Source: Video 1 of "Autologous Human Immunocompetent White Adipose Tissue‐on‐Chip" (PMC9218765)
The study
The authors build a microfluidic model of human white fat. Mature adipocytes, cells of the stromal vascular fraction (SVF: stem cells, progenitors, fibroblasts, immune cells), endothelial cells and immune cells from the same donor are combined in chosen mixtures, and the authors test tissue structure and function.

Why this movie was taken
It is part of the structural description of the model. Primary human SVF cells were labelled with CellTracker Deep Red, mixed with mature adipocytes in a hyaluronic acid/gelatin hydrogel, and injected densely packed into the chip's tissue chambers. No drug or inflammatory stimulus is mentioned. Endothelial cells are normally added only a week later. One panel, 7 frames; the printed numbers run from 0 to 6, taken as hours after injection (about 1 h apart). Scale bar 100 µm. The colours are not explained: magenta is probably the SVF tracker, green probably adipocyte lipid stain, cyan-green spots possibly nuclei; this is unsure.

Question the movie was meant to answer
Where are the labelled SVF cells among the adipocytes, and do they change position during the first hours after injection?

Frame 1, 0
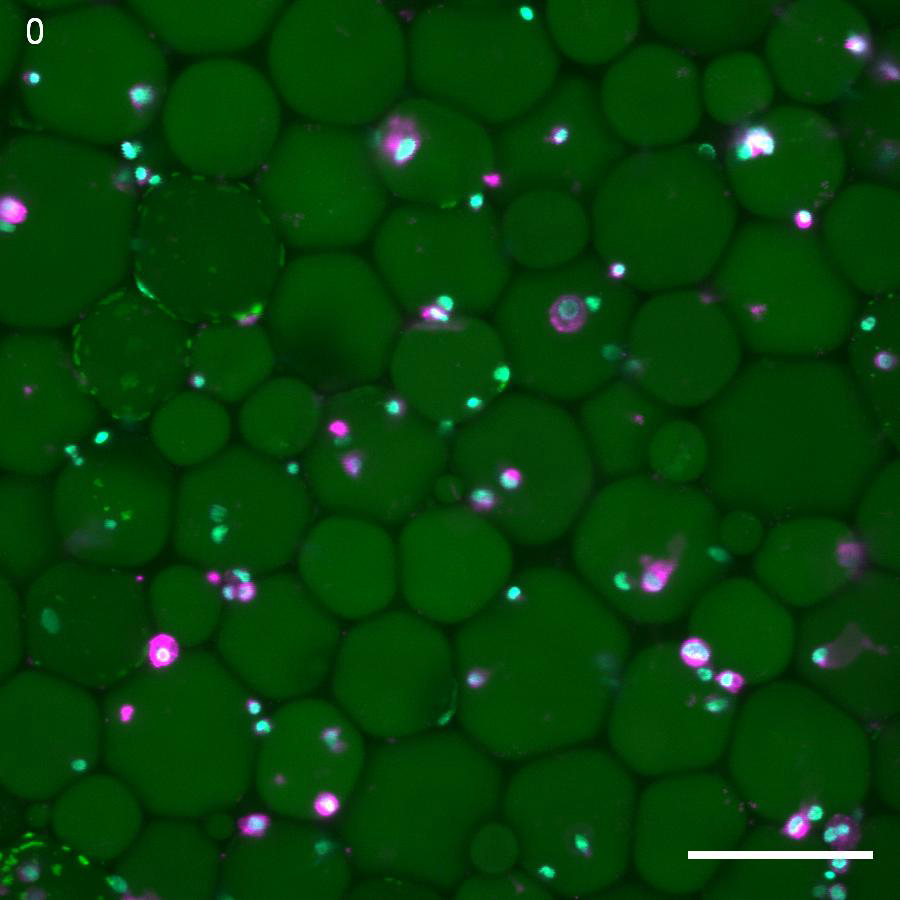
This is a rebuilt human fat tissue, in which mature adipocytes share a hyaluronic acid/gelatin hydrogel with stromal vascular cells (SVF). Each white adipocyte stores triglyceride in one huge droplet that pushes its nucleus and thin cytoplasm to the rim. In native fat, the SVF supplies progenitors that renew adipocytes, fibroblasts that build matrix, and immune cells that patrol and clear debris. Here the movie asks where these small cells settle and whether they move in the first hours.

At hour 0 the adipocytes, mostly 40 to 75 µm across in this plane and up to about 90 µm, are packed so tightly that many flatten against their neighbours, leaving only narrow gel-filled seams. Their even filling, probably the lipid stain, fits intact single droplets. A few on the left carry lipid-stained specks around the rim, perhaps small peripheral droplets. One brighter rim segment also carries the nuclear-type signal, so it is probably a flattened nucleus.

Tracker-positive SVF cells, about 10 to 20 µm, sit singly or in small clusters, in the seams or apparently over adipocyte faces, most likely on their surfaces above or below the focal plane. Most are round, as expected just after dissociation and injection, before adhesion; one at the lower right already looks drawn out. Spots with little tracker are probably nuclei of adipocytes, unlabelled cells or dead cells. Motility cannot be judged yet.

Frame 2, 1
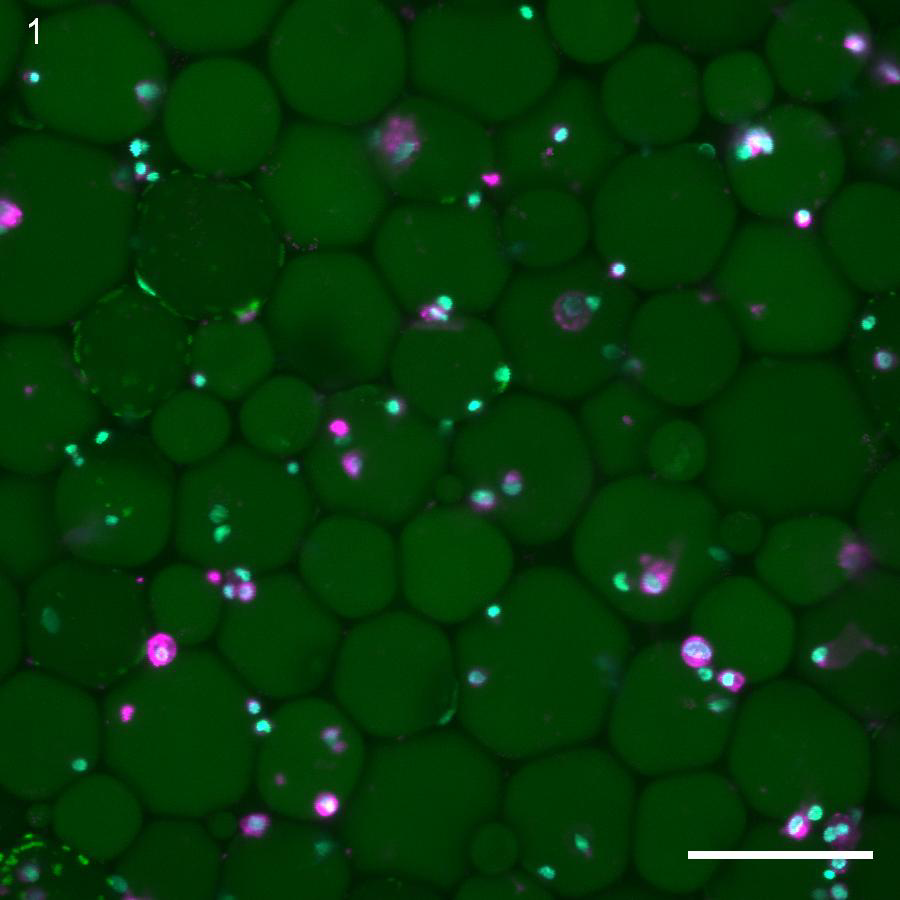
Over the first hour the adipocytes hold still as a packed scaffold. Their outlines and flattened contacts barely change, and no droplet visibly ruptures or fuses. Against that fixed background, the clearest mover is a small cell with a bright, probably nuclear, signal and faint tracker. If it is the same cell, it shifted about 15 µm along the edge of a large central adipocyte, with a weak tracker spot travelling beside it. Because its neighbours stayed put, gel drift is unlikely. This suggests active crawling, perhaps by an immune cell, but one step cannot establish that or its identity.

Most other SVF cells remain within a few micrometres of where they were and stay rounded, so they are probably held by the gel and tight packing, or not yet adherent. Three tracker-positive cells lose much more signal than the general fading of about 13%: a large one on an upper adipocyte, a ring-shaped one at upper centre-right and a round one at the centre. Each drops to about 50 to 60% of its tracker and roughly half or less of its nuclear signal. The ringed cell keeps a sharp outline in the same place, so a leaky membrane, perhaps injury from dissociation, is possible; the large cell may simply have shifted in depth. Fine tracker-positive specks now line an upper-left seam, possibly cell fragments, vesicles or a thin process entering focus.

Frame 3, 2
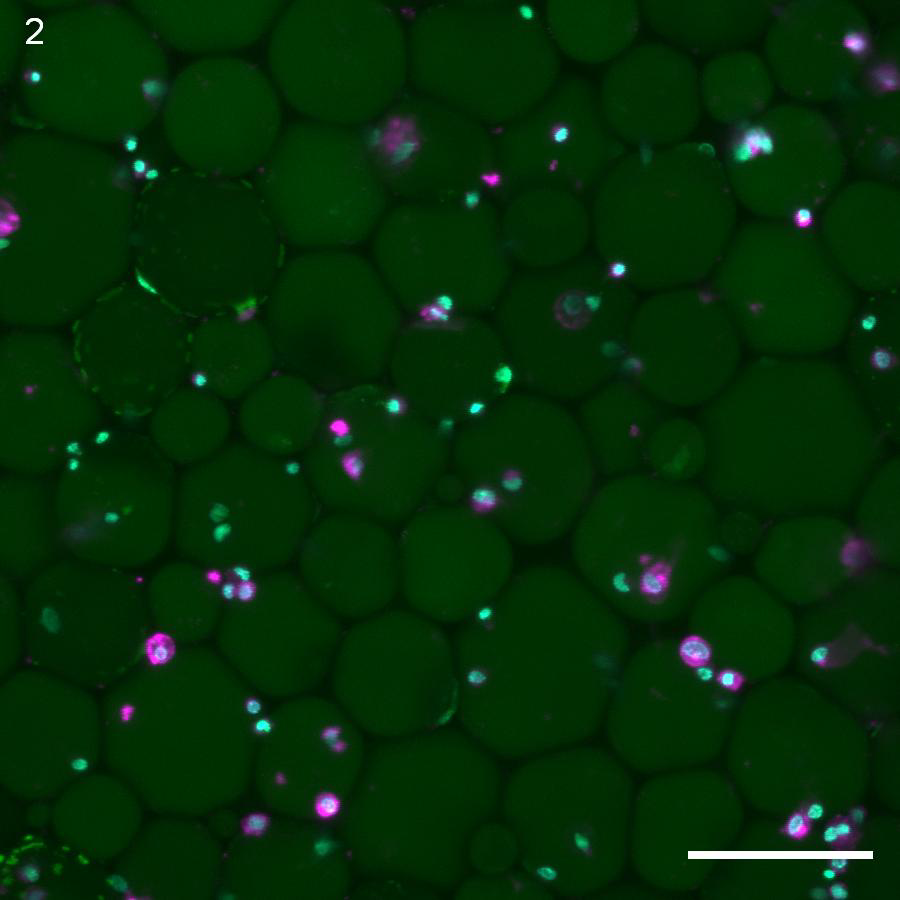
Between hours 1 and 2 the tissue stays mechanically settled, and the small stromal or immune-sized cells make only local adjustments. A weakly tracked cell on the rim of a large central adipocyte, probably the earlier mover, shifts only about 5 µm, while another on the same adipocyte stays put. Small cells in two seams at the left also reposition by a few micrometres relative to each other. Such unequal steps fit probing or slow crawling in confined gel better than bulk flow, but rolling or depth shifts could look similar.

A tracker-positive cell on a large adipocyte right of centre begins to change its outline. Its faint upper process has lost nearly half its signal within the hour, far more than general fading explains, and a dim rounded lobe starts to show on the opposite side of the cell. It may be redistributing its cytoplasm, although a slight tilt or depth change could also do this.

The fine tracker-positive specks in the upper-left seam have gone, which argues against a fixed process and fits loose vesicles, debris or a thin cell edge leaving focus. The drawn-out cell at the lower right keeps its shape, so it is probably already anchored. The bright rim segments on the left adipocytes also largely persist, which suggests fixed peripheral structures rather than moving cells.

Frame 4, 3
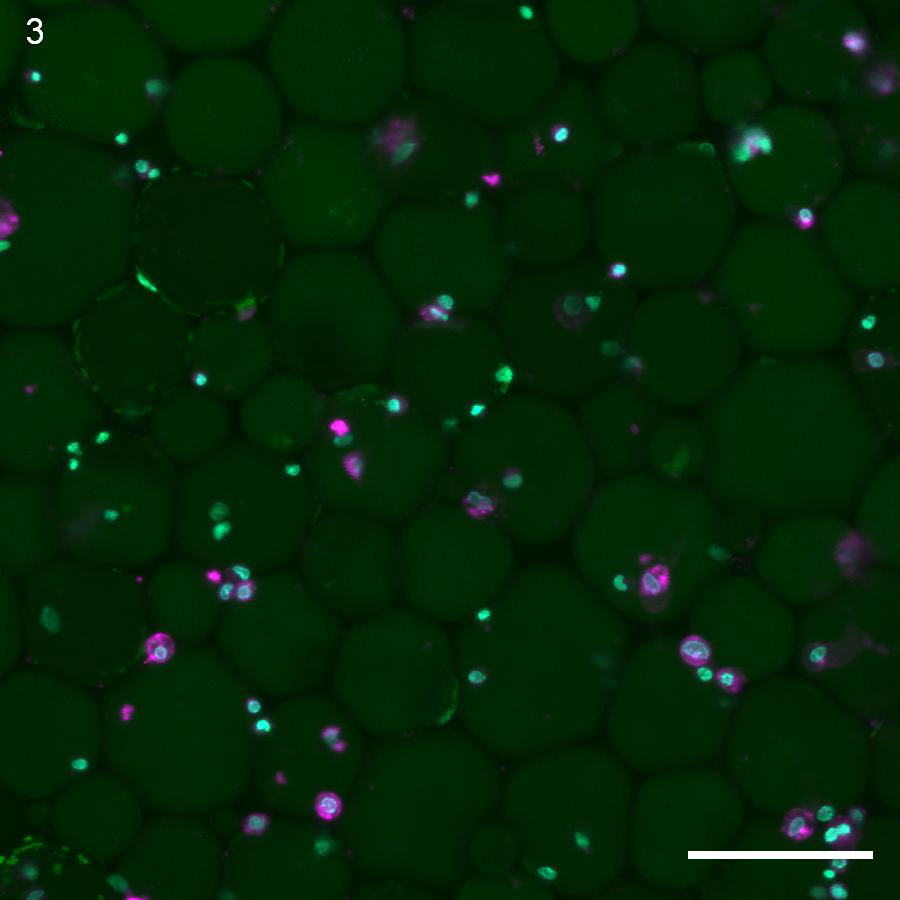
A few individual cells now change abruptly while the tissue around them stays still. At the centre, one SVF cell's nucleus drops to about a third of its brightness, swells from roughly 57 to 86 µm² and shows a crisp outline, while its tracker-positive cytoplasm looks broader and more irregular. A cell in the lower-right cluster loses about half its nuclear signal and its tracker spreads into a ragged ring. Most other nuclei neither dim nor sharpen this way, so a focus change across the field is unlikely. Swelling with loss of stain suggests injury or early death, but a local depth shift or live spreading cannot be excluded without a viability dye.

Other SVF cells seem to be changing shape more than travelling, as expected when freshly embedded cells begin to grip their surroundings. The rounded lobe on the cell right of centre grows while its nucleus barely moves, either a protrusion or a bleb. Near the right edge, a formerly round cell now shows a flat tracker-positive sheet reaching about 10 µm beyond its nucleus. The drawn-out cell at the lower right shows cytoplasm beyond its nucleus, so "anchored" should not be read as static.

In an upper-left seam, one small, weakly tracked cell shifts about 6–7 µm away from two neighbours that move much less, which favours individual motility over tissue drift. The adipocytes remain packed and intact.

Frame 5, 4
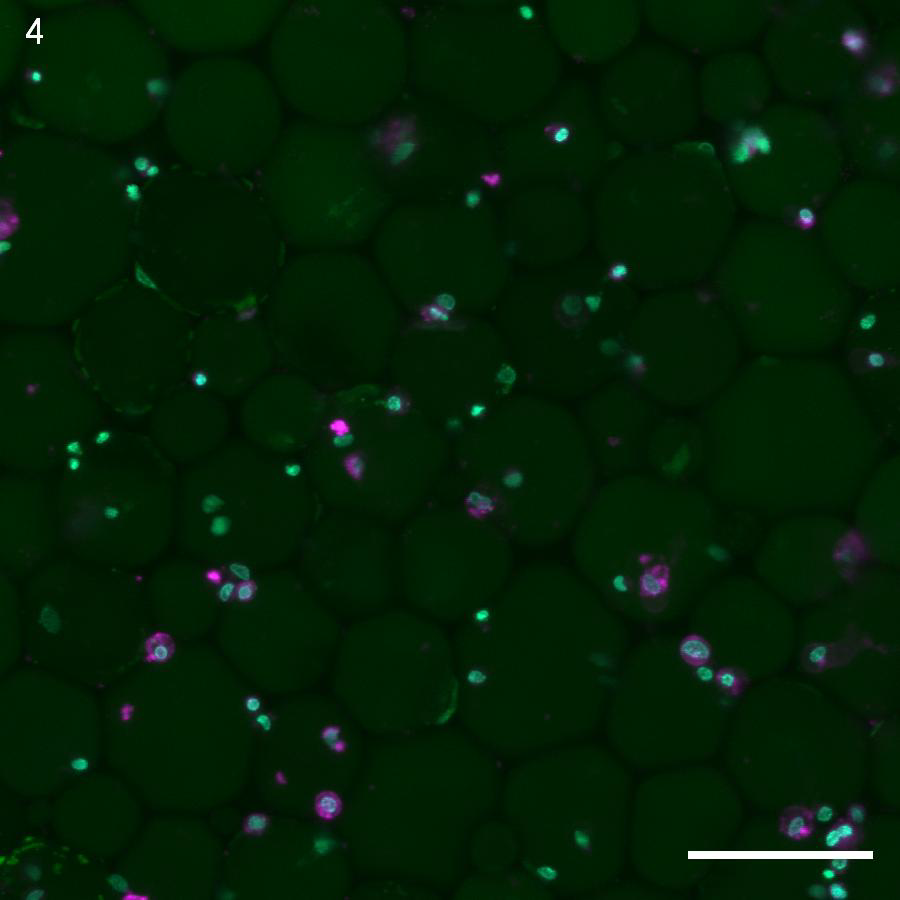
One small, weakly tracked cell in the upper-left seam probably makes the longest excursion so far. The spot beyond the two neighbouring nuclei is gone, and a similar one now lies on their other side, next to the adipocyte with the bright rim. If it is the same cell, it travelled about 30 µm in an hour, reversing its previous direction, while the pair barely moved. That pattern fits a cell crawling through the narrow gap between adipocytes, although two cells swapping in and out of focus is possible.

Three nuclei change suddenly in this same hour without moving: the flattened one on the left adipocyte's rim, one in the cluster left of centre and one at an adipocyte edge above centre. Each falls to about a third of its brightness and enlarges roughly 1.4 to 1.7 times, and its outline becomes visible, while most other nuclei fade by less than a tenth. Swelling alone would only dilute the stain, but the total signal also falls, so stain is probably being lost. Nuclear swelling accompanies necrosis in other cells [PMC4629133], so injury is possible here, but nothing in the movie reports viability.

Most tracker-positive SVF cells hold their positions. The lobe on the cell right of centre persists, making a single transient bleb less likely, since blebs usually retract within minutes [PMC4632591]. The drawn-out cell also keeps its shape.

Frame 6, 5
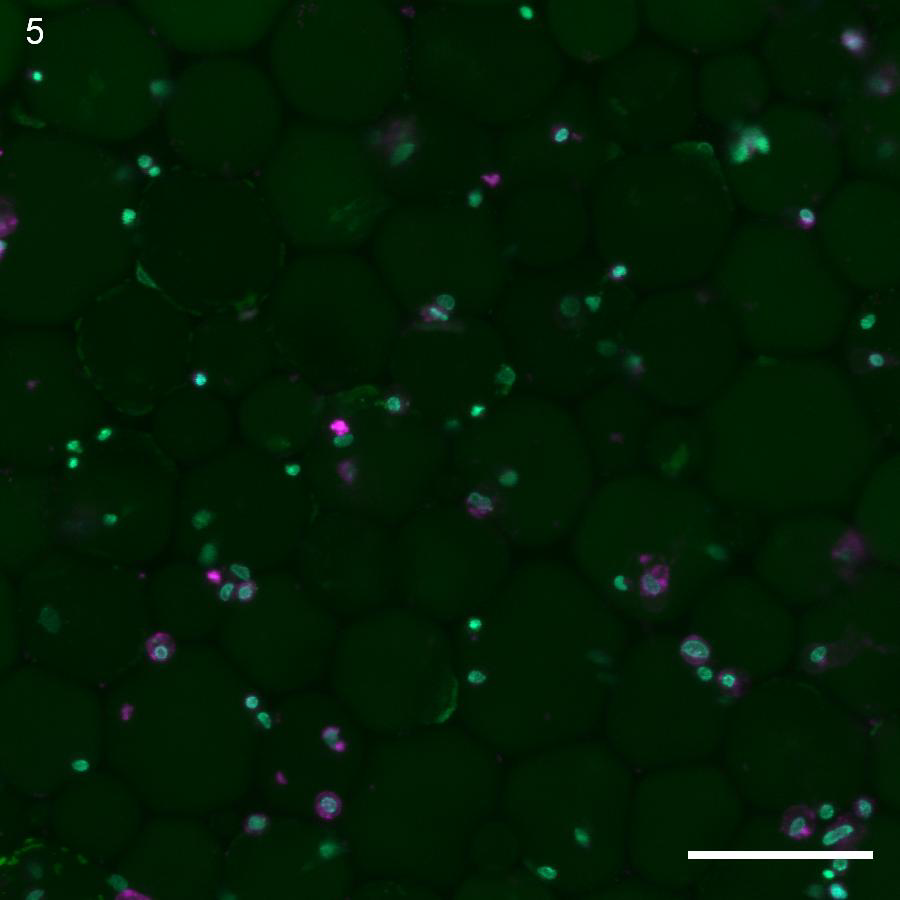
The small, weakly tracked cell in the upper-left seam keeps going in its new direction, advancing about 14 µm along the adipocyte's edge while the neighbouring pair barely moves. A second step on the same path strengthens the case for one crawling cell over two swapping focus, possibly a leukocyte guided by the narrow gap, although no marker identifies it. The small cell on the rim of the large central adipocyte, almost still for the previous two hours, also creeps on by about 6 µm.

Two further cells with almost no tracker, on an adipocyte left of centre, shift the same way but unequally, about 10 and 16 µm, and separate slightly. Nearby cells stay put, so a general tissue shift is unlikely, but both also dim, so a local slip of gel over the adipocyte surface or a change of depth could carry them.

In the lower-right cluster, two touching nuclei now read as a single elongated shape within tracker-positive cytoplasm, and a neighbour sits about 5 µm farther out. This fits cells rearranging, or two overlapping nuclei lining up in the plane; fusion is not shown. Most strongly tracked cells still hold position, suggesting that travel so far belongs mainly to the small, weakly tracked ones.

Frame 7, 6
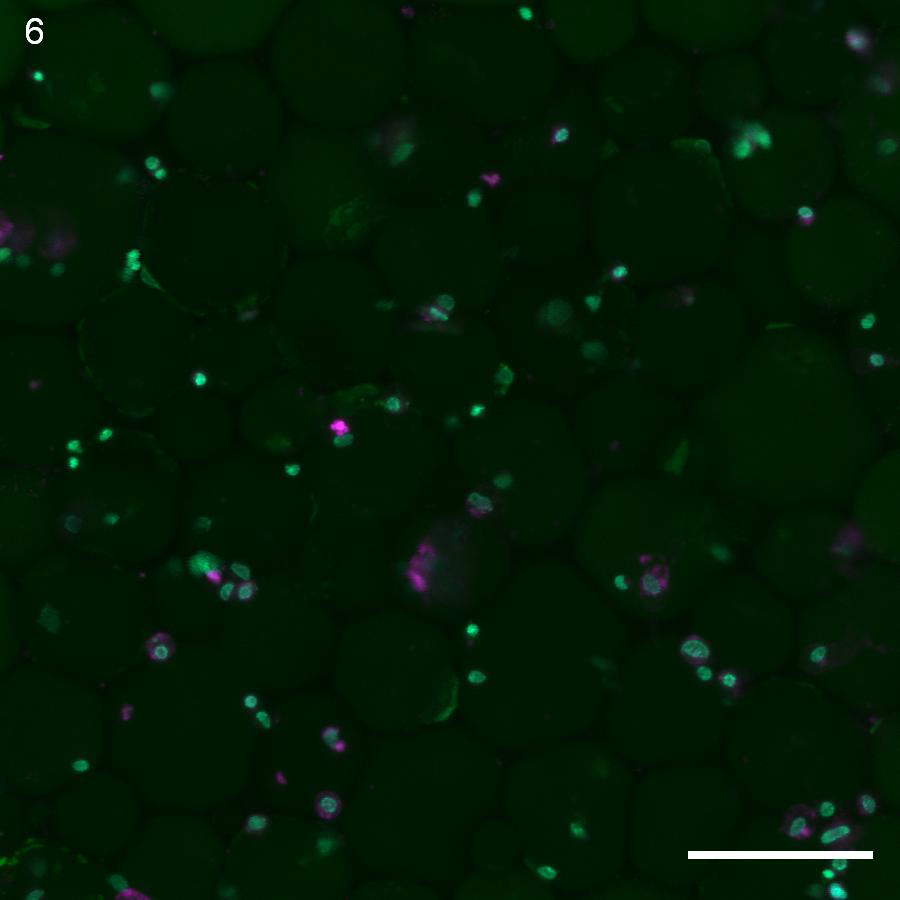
The small, weakly tracked cell in the upper-left seam now makes a third step in the same direction, about 25 µm toward the flattened nucleus at the adipocyte junction. Its signal shows two bright nucleus-sized lobes and a dimmer third, either because it moved during scanning or because more than one nucleus now lies there. The neighbouring pair shifts about 4 µm and the flattened nucleus about 1 µm, so tissue drift explains little of this, and the path fits a cell crawling through a seam. Its identity remains unproven.

Local settling or a depth shift now also matters: adipocyte outlines toward the upper right change size within the hour while the rest of the packing holds, probably because the plane cuts them at different levels. A broad, diffuse tracker-positive cell appears over a central adipocyte, while the smaller one above it, already fading, disappears. At the left edge, two dim tracker-positive bodies, each with a small nucleus below, repeat the pattern of the bright cell beside them, so they may be one cell that shifted during scanning. Exchange between depths and local movement are more likely than long-distance migration.

The ringed cell at upper centre-right now has a larger, more diffuse nucleus. Most other SVF cells, including the drawn-out cell, hold position. Over six hours, probably only a mobile minority travels among largely stationary SVF cells.

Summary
This rebuilt fat pairs mature adipocytes, each dominated by one large lipid droplet, with small stromal vascular (SVF) cells that normally supply progenitors, matrix-making fibroblasts and immune surveillance. Tight packing turns the adipocytes into a scaffold, leaving narrow gel-filled seams for the small cells. From hour 0 to 5 the adipocytes barely moved, and no clear rupture or fusion was seen. By hour 6 some outlines toward the upper right had changed size, probably from settling or a shift in depth.

Most tracker-positive SVF cells stayed in place, some only changing shape, as the cell right of centre did between hours 1 and 3. Adhesion is likely but was not measured. A few weakly tracked cells travelled. One crept about 30 µm net along a central adipocyte, about two-thirds of it by hour 2. Another, in the upper-left seam, probably reversed after hour 3 and covered about 65 µm by hour 6. Meanwhile a few cells lost nuclear signal abruptly, some with swelling nuclei, which may mark injury.

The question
The movie answers partly. At hour 0, tracker-positive cells already lie singly or in clusters, in seams between adipocytes and apparently over their faces. One plane cannot show whether the latter sit above or below the adipocyte. Comparing hours 0, 3 and 5, most strongly labelled cells remain within several micrometres of their starting positions, with local shape changes. Clear travel belongs to weakly tracked cells (upper-left seam, hours 3 to 6; central adipocyte, hours 0, 2 and 5). A weak tracker signal accompanies both, so SVF origin is plausible but unproven. The broad tracker-positive cell appearing centrally at hour 6 probably changed depth. Hourly sampling leaves some identities ambiguous.

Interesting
1. The upper-left cell follows an adipocyte edge, so seams may guide cell traffic. The path is fairly convincing; leukocyte identity is only a guess. Its net 14 to 30 µm per hour is under 0.5 µm/min, whereas immune cells below about 2 µm/min are often classed as arrested [PMC8762290], though hourly frames hide detours and a stromal cell is possible. Imaging z-stacks every minute with live CD45 and CD14 labelling would test both.

2. Signal loss is uneven and sometimes sudden. Labelled cells typically keep about a quarter of their tracker by hour 6, but the ringed cell at upper centre-right is down to a fifth by hour 3, while a few compact bodies keep 70% or more. Single nuclei dim abruptly at hours 1, 3 and 4, and those at hours 3 and 4 also enlarge, while most others do not. Uniform bleaching cannot explain this; membrane damage, light damage or depth could, and some bright bodies may be dead cells or fragments. A viability dye, unimaged controls and z-stacks would separate these.

3. Thin curved or streaked structures stand out on several adipocytes (upper right, upper left of centre, and a blade in a small adipocyte right of centre, hours 3 to 6). Over the upper-left one, the streaks brighten above the fill even as the fill fades, so better contrast alone is not enough; a surface entering focus or dye uptake is likelier. They could be spreading cells, adipocyte cytoplasm or matrix; confidence is low. Perilipin, actin and collagen staining could distinguish them.

